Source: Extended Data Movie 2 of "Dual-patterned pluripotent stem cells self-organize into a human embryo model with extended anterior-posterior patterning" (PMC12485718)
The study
The authors pre-treat human pluripotent stem cells with either anterior (FGF2) or posterior (CHIR99021, then CHIR99021 plus retinoic acid) cues, aggregate them in U-bottom wells, combine the two kinds of aggregate, and follow what forms.

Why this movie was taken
It appears to be the anterior-only (A-only) condition, for comparison with posterior-only and combined cultures. Human iPS11-mScarlet cells, pre-treated with FGF2 for 2 days, are seeded at 4,000 cells per well without posterior cells. Under the protocol, retinoic acid and 5% Matrigel are added at 48 h. Single panel: brightfield merged with red, the mScarlet label of the anteriorized cells. The paper does not explain the pale red background areas. 61 frames, one every 2 h; the printed clock runs from 00:00 to 120:00 (h:min). Scale bar 100 µm.

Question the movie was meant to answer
How do anteriorized cells behave over five days when cultured without posteriorized cells?

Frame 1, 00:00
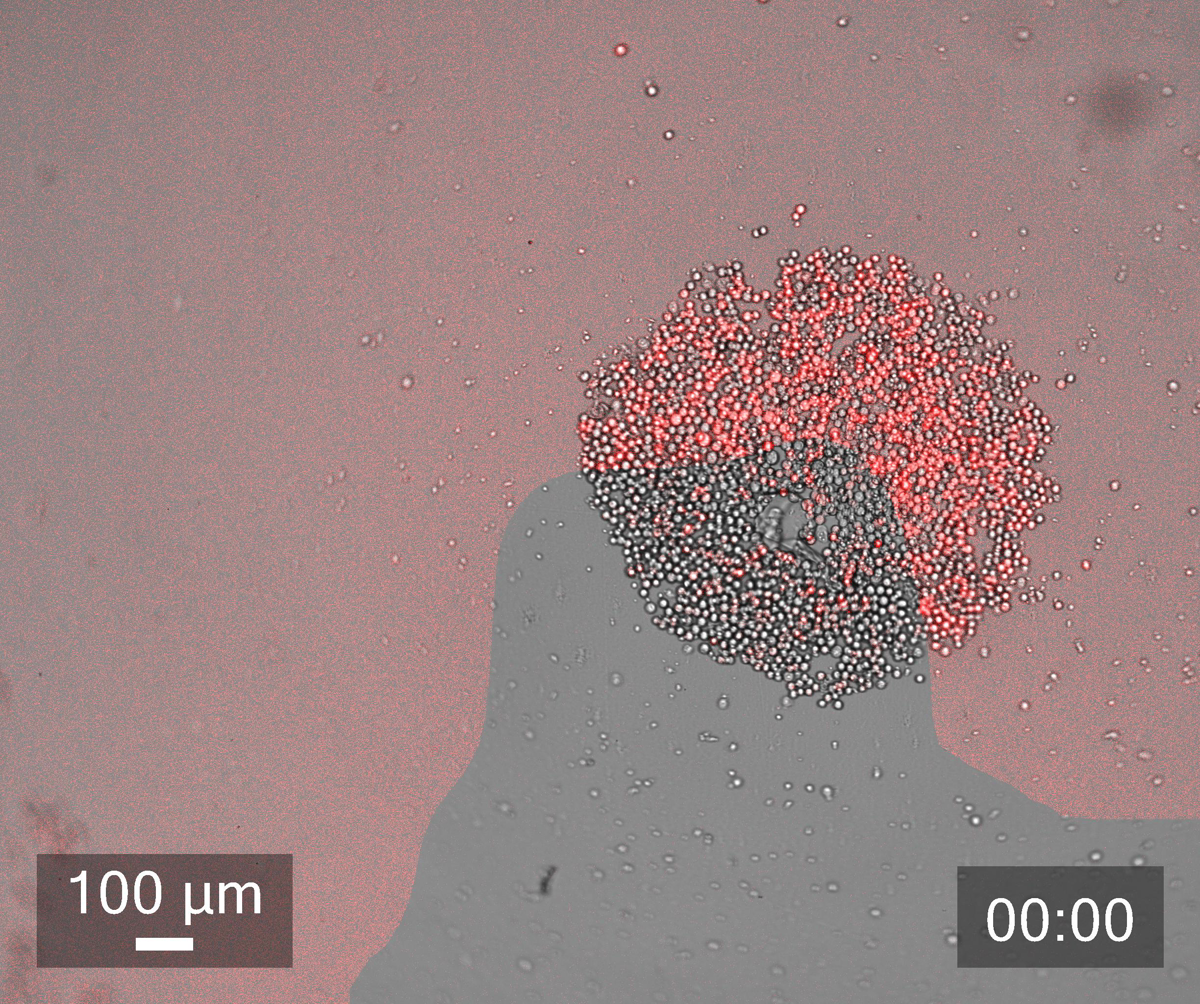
The anteriorized cells are still a loose crowd of individuals, not yet a tissue. These are human pluripotent stem cells carrying mScarlet and pre-treated with FGF2, apparently seeded without posteriorized partners. In similar cultures, dissociated stem cells gather at the bottom of a U-shaped well, rebuild E-cadherin contacts, and then use cortical actomyosin tension to compact into a smooth aggregate. Survivors can polarize into epithelium and, given basement-membrane components, open lumens. The retinoic acid and Matrigel due at 48 h supply a patterning signal and such a matrix. The test is whether these cells can organize, grow or elongate without the posterior population, which in embryos is the kind that drives axial extension.

At this moment the cells have settled into a roughly 800 µm, nearly flat disc. Almost every cell is round with its own bright outline, gaps remain between neighbours, and stragglers lie scattered outside, so adhesion is weak and compaction has not begun. Rounding is typical of freshly dissociated cells and does not show how many will survive. mScarlet drops abruptly across part of the disc, but that edge continues through cell-free background, so it probably reflects image processing or illumination, not a second cell type.

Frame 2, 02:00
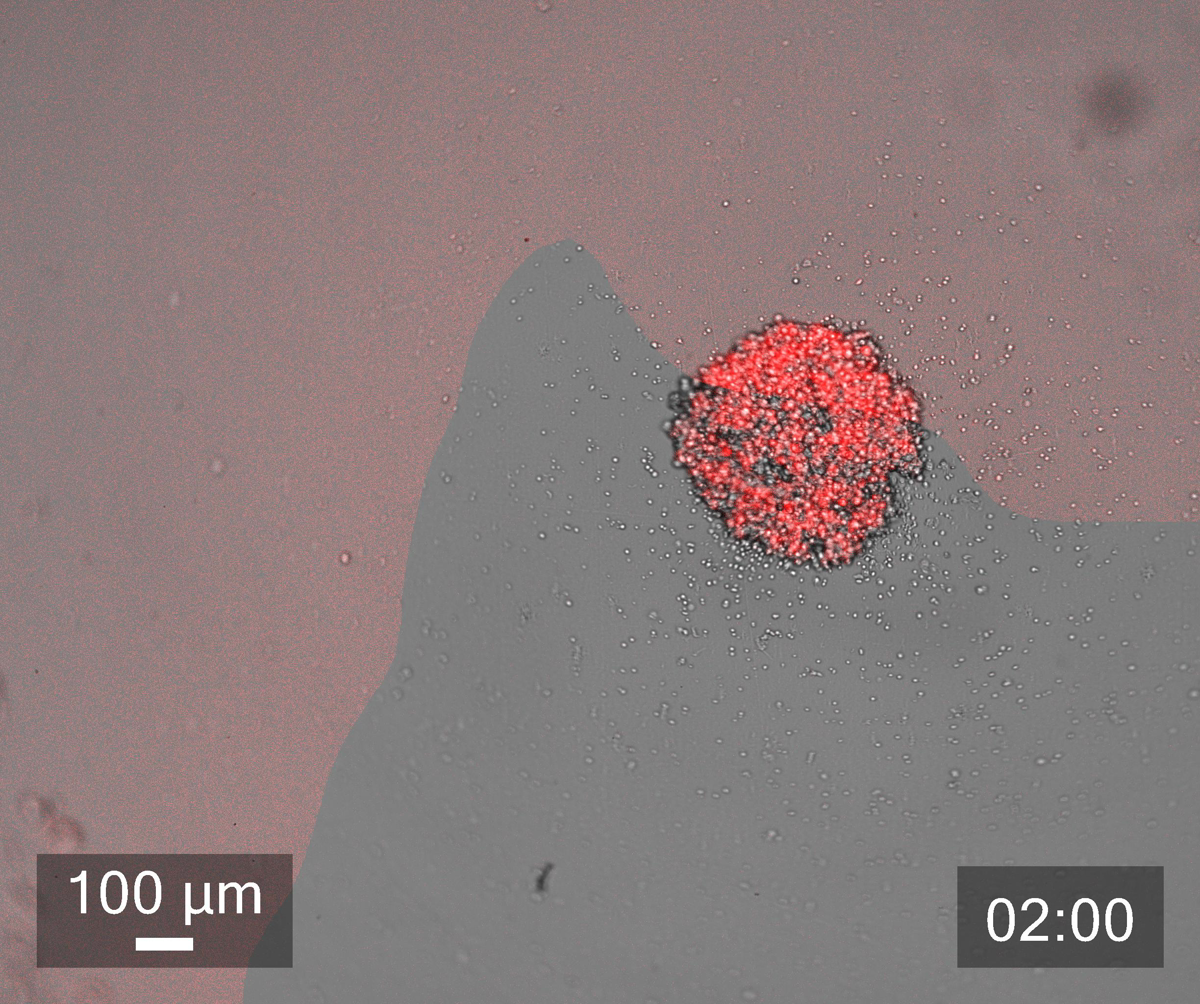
The anteriorized cells have drawn together into one cohesive aggregate, shrinking from a disc about 800 µm across to about 440 µm. That leaves roughly 30% of the original footprint, too large a drop for closing the gaps alone, so cells have probably piled into several layers. Stacking would also explain the denser mScarlet signal and the dark, thick rim. In other stem-cell cultures, cadherin contacts and actomyosin tension pull cells inward this way, while gravity on the curved well brings them together; two frames cannot separate these contributions.

Compaction is incomplete: individual round cells still show, the margin is lumpy and notched, and no smooth epithelial edge exists. The many particles left around it are mostly smaller than the seeded cells and carry little mScarlet, so they are probably debris and dying cells that failed to adhere. The signal boundary has shifted independently of the cells, and mScarlet now shows widely on both sides of it, strengthening the view that it is an artefact.

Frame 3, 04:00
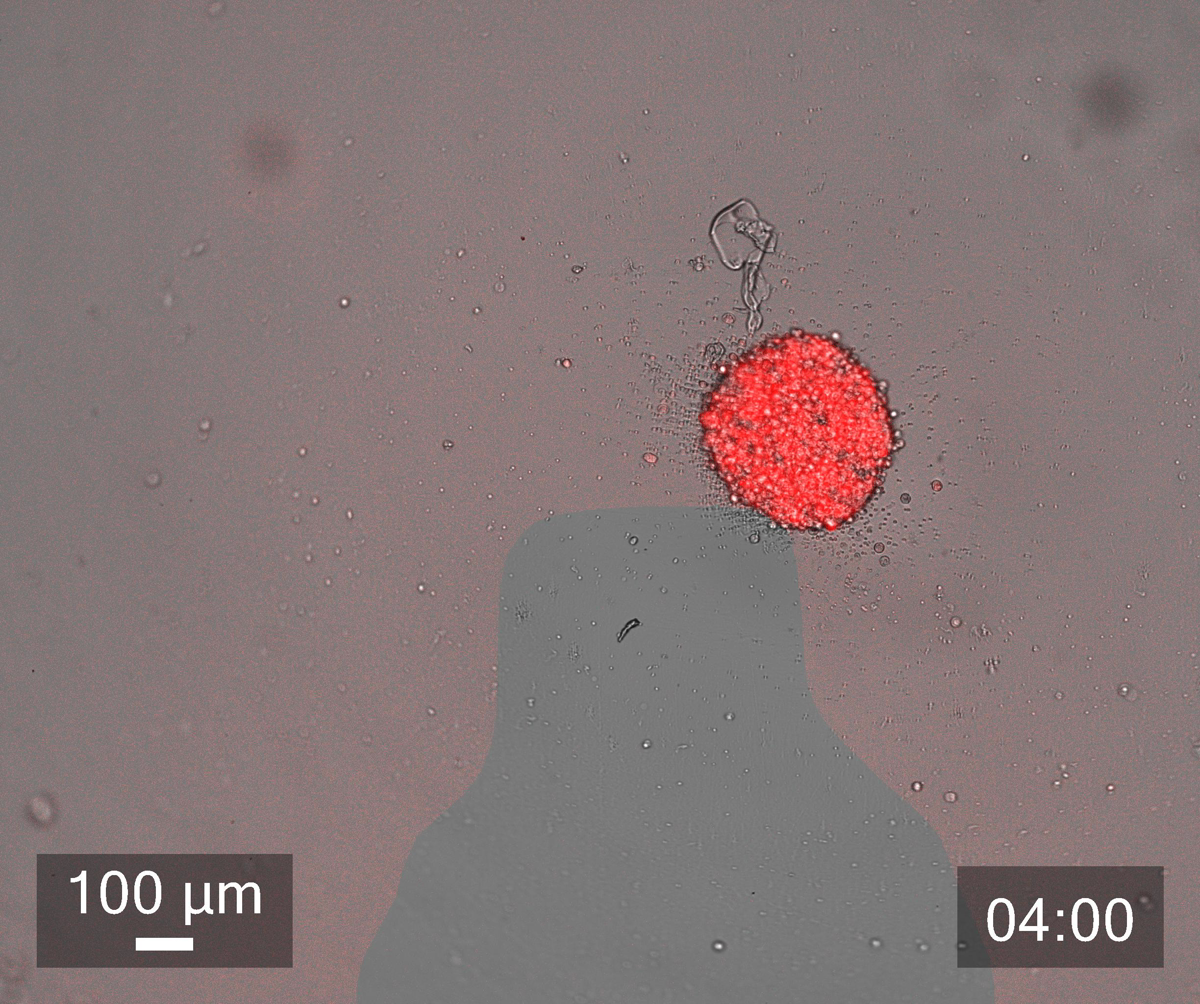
The anteriorized cells are still compacting, and the aggregate is becoming a single rounded mass. It has contracted from about 440 to 335 µm across, leaving roughly 60% of its previous footprint, a smaller loss than in the first two hours. The dark gaps between cells have mostly closed and the marginal notch is gone. This fits spreading cell-cell contacts and rising surface tension, probably from cadherin adhesion and cortical actomyosin, which pull irregular edges inward. mScarlet is now nearly continuous, better explained by tighter, deeper packing than by new expression.

Compaction is not finished: single cells remain visible and round ones stud the rim. If cells are about 13 µm wide, 4,000 would fit in a solid sphere of roughly 200 µm, so the mass is probably still flattened or loose. A clear, folded, unlabelled strand now lies beside it. A similar clear object sat among the loose cells near the centre of the disc at 00:00, so it is probably a piece of debris uncovered or expelled as the cells closed up, not outgrowth. Fewer bright particles surround the aggregate, but focus has changed, so this does not show that stragglers were incorporated.

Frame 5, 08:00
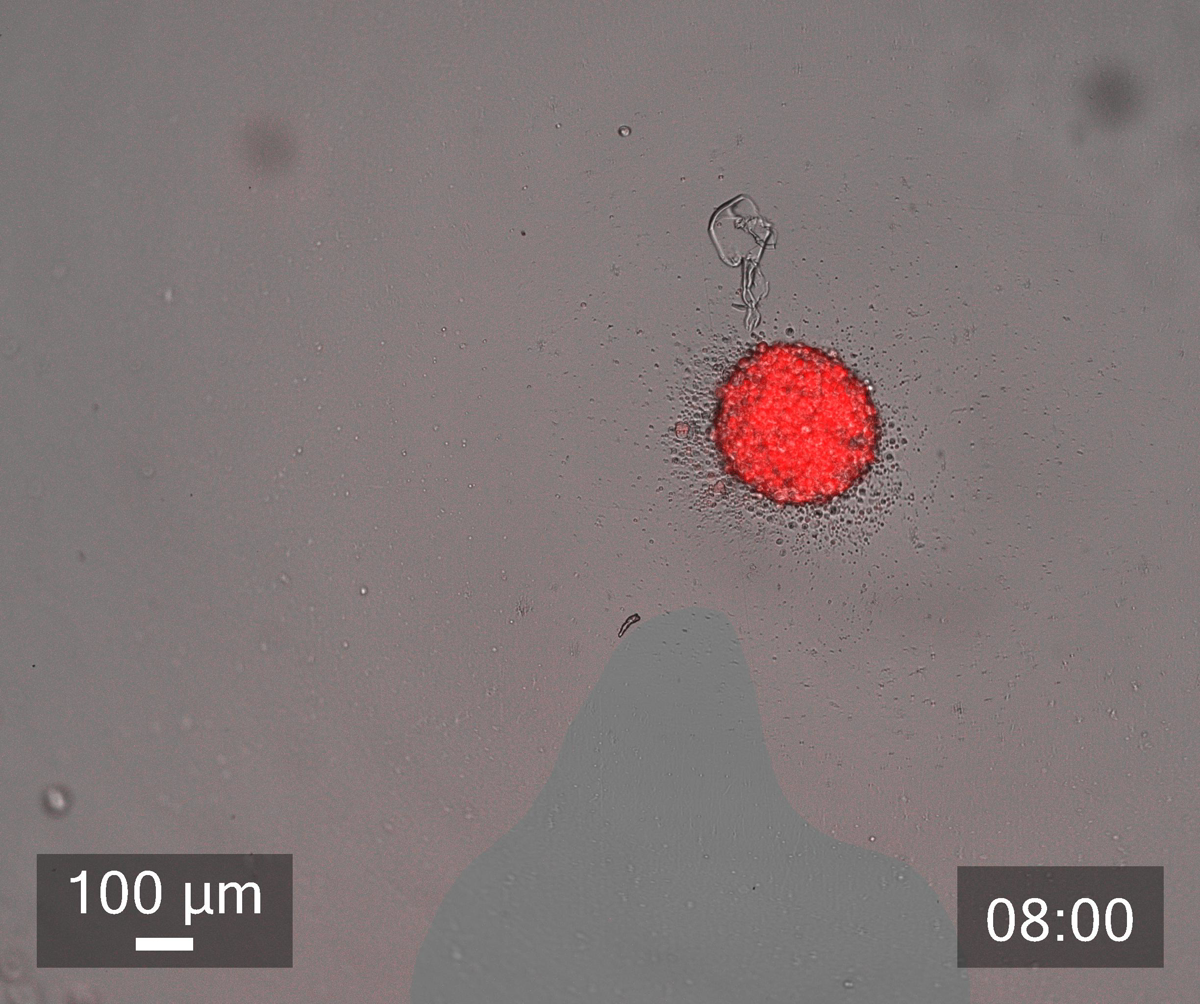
The anteriorized cells are still compacting, but more slowly, as expected when adhesion and cortical tension have closed most of the free space and tightly packed cells resist further squeezing. The aggregate narrows steadily from about 335 to 285 µm, leaving roughly 70% of its footprint after four hours, whereas the previous two hours alone left 60%. Its outline is now nearly circular, most bright round cells on the rim are gone, and individual outlines inside are blurring. This suggests that outer cells are flattening into their neighbours, although some may have detached, and the margin is still bumpy.

A halo of small particles has thickened around the aggregate. Most are much smaller than cells and lack obvious mScarlet, so they are probably fragments of cells that died after dissociation, settling down the curved well or shed from the mass. A focus change may also make them more visible. No lumen, protrusion or elongation is visible.

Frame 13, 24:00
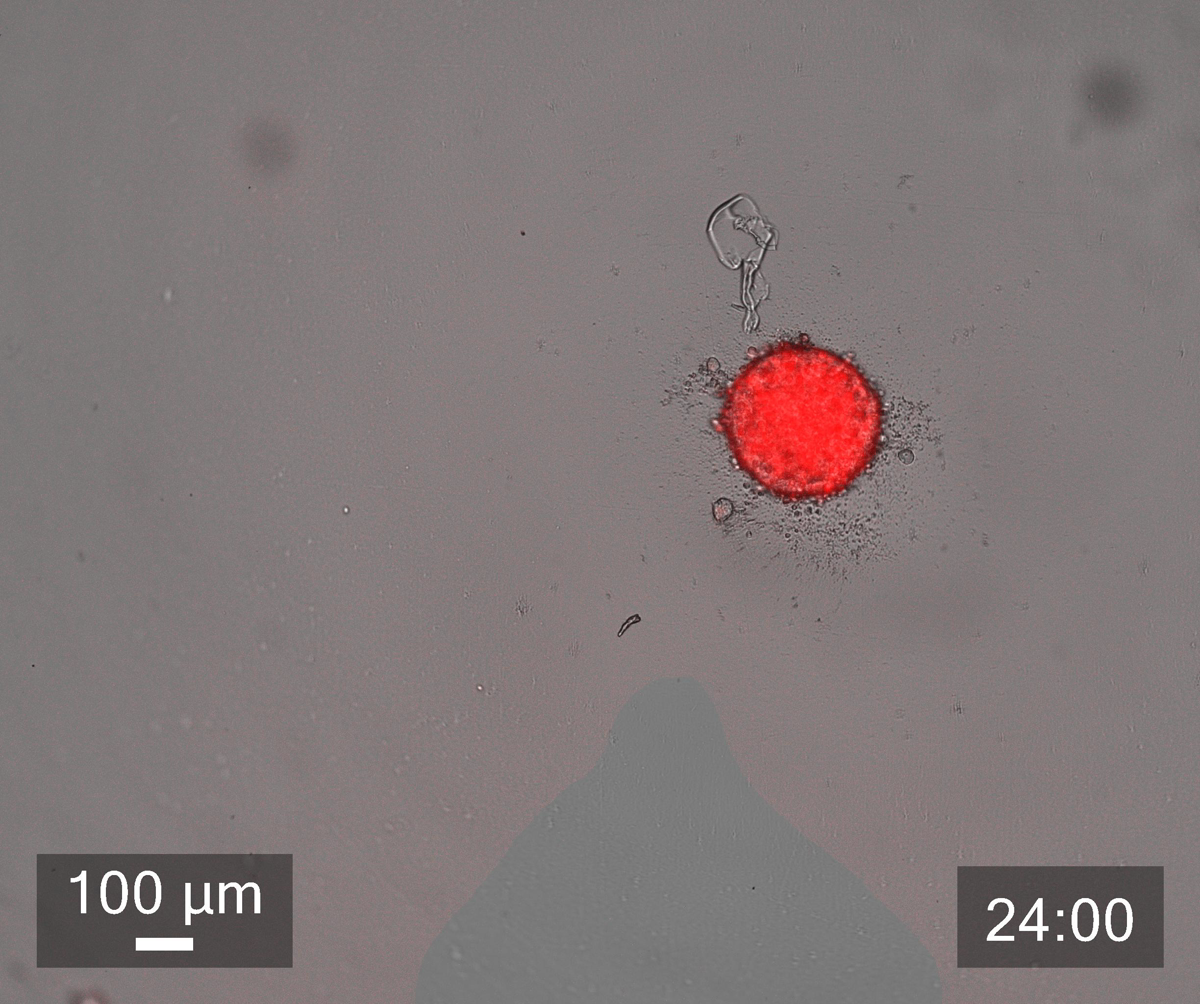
The anteriorized cells have largely finished compacting and now hold together as a stable, near-spherical aggregate. Its width barely changes over 16 hours, from about 285 to 275 µm, so adhesion and cortical tension are probably near balance with the cells' resistance to squeezing. Inside, cell outlines blend into a nearly even mScarlet signal and the margin gradually smooths beneath the attached round cells, consistent with tighter contacts, although greater thickness would also blur them.

A steady width does not mean the cells stopped dividing: the mass may be thickening as it rounds up, or division may be offset by cell loss. The small round bodies on the rim are probably shed or dying cells. The particle halo has thinned and clumped into patches. Faintly labelled bodies 25–40 µm wide appear at changing positions nearby, probably loose clumps of dying cells rather than outgrowth. No lumen or elongation axis is visible, and neither retinoic acid nor Matrigel is due yet.

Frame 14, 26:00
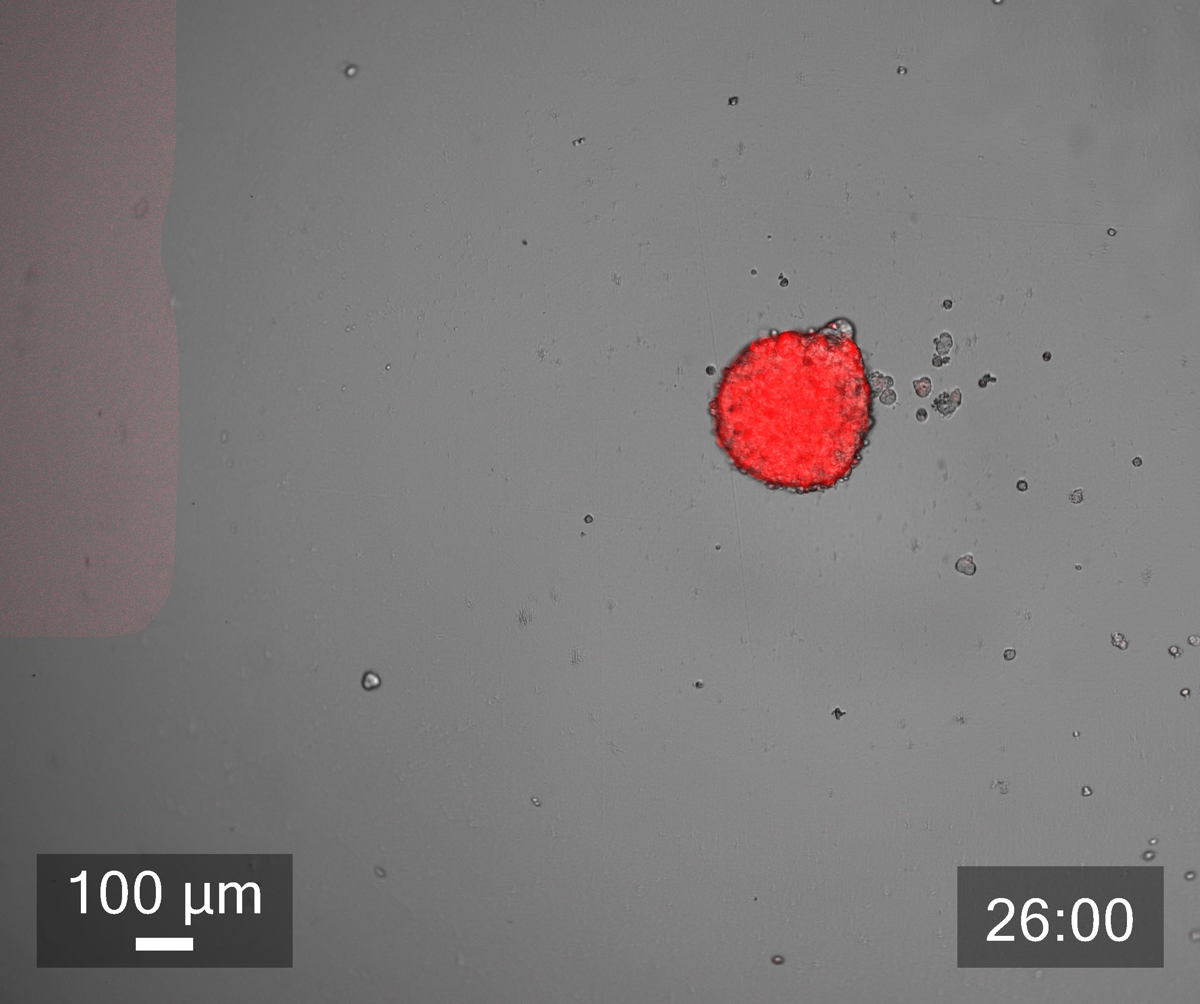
The anteriorized cells hold together through what was probably a disturbance of the well, most likely a medium change or other handling near 24 h, though none is documented. In a single two-hour step the particle halo and the clear strand both vanish, and round bodies appear scattered widely through the well. Slow cell behaviour would hardly do all this at once. The loss confirms that the halo was loose material and that the strand was not outgrowth.

The aggregate stays about 280 µm wide, so its cell-cell adhesion withstands the disturbance. Its outline is now less circular, with one flattened side carrying darker, mScarlet-poor patches and a pale cap about 50 µm across. The mass may have rolled, exposing dying cells once hidden beneath it, or the flow may have pressed loose clumps onto it. The cap's sudden arrival and weak label argue against a growing bud, but whether it persists will be the better test.

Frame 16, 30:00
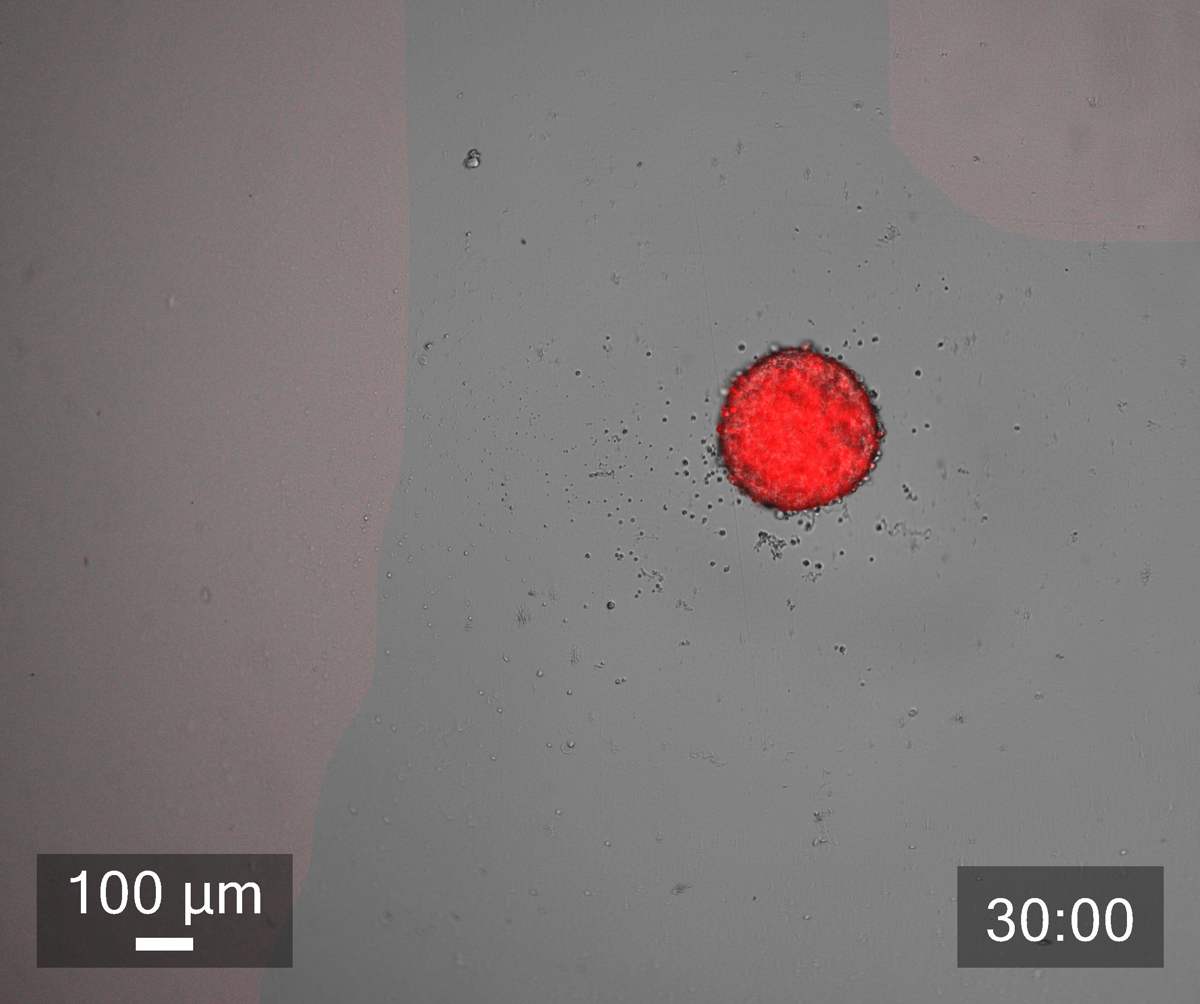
The anteriorized cells have restored a nearly circular aggregate, mostly by 28:00, and hold it through 30:00. Cells bound by cadherins and pulled taut by cortical actomyosin behave rather like a viscous droplet, so surface tension probably removed the flattened side, although rolling could also have turned it out of view. The pale cap is gone within two hours, supporting loose or dying material over a growing bud; whether it detached or was absorbed is not visible.

The aggregate measures about 285 µm across, against 280 µm, too small a difference to show growth. Dark, mScarlet-poor patches persist near its edge, perhaps dying cells or debris on the surface, and small round bodies still stud the rim. The larger loose clumps disappear while fine particles reappear and then lie closer to the aggregate, consistent with stirred-up fragments sinking down the curved well, possibly joined by newly shed ones. No lumen or elongation axis is visible.

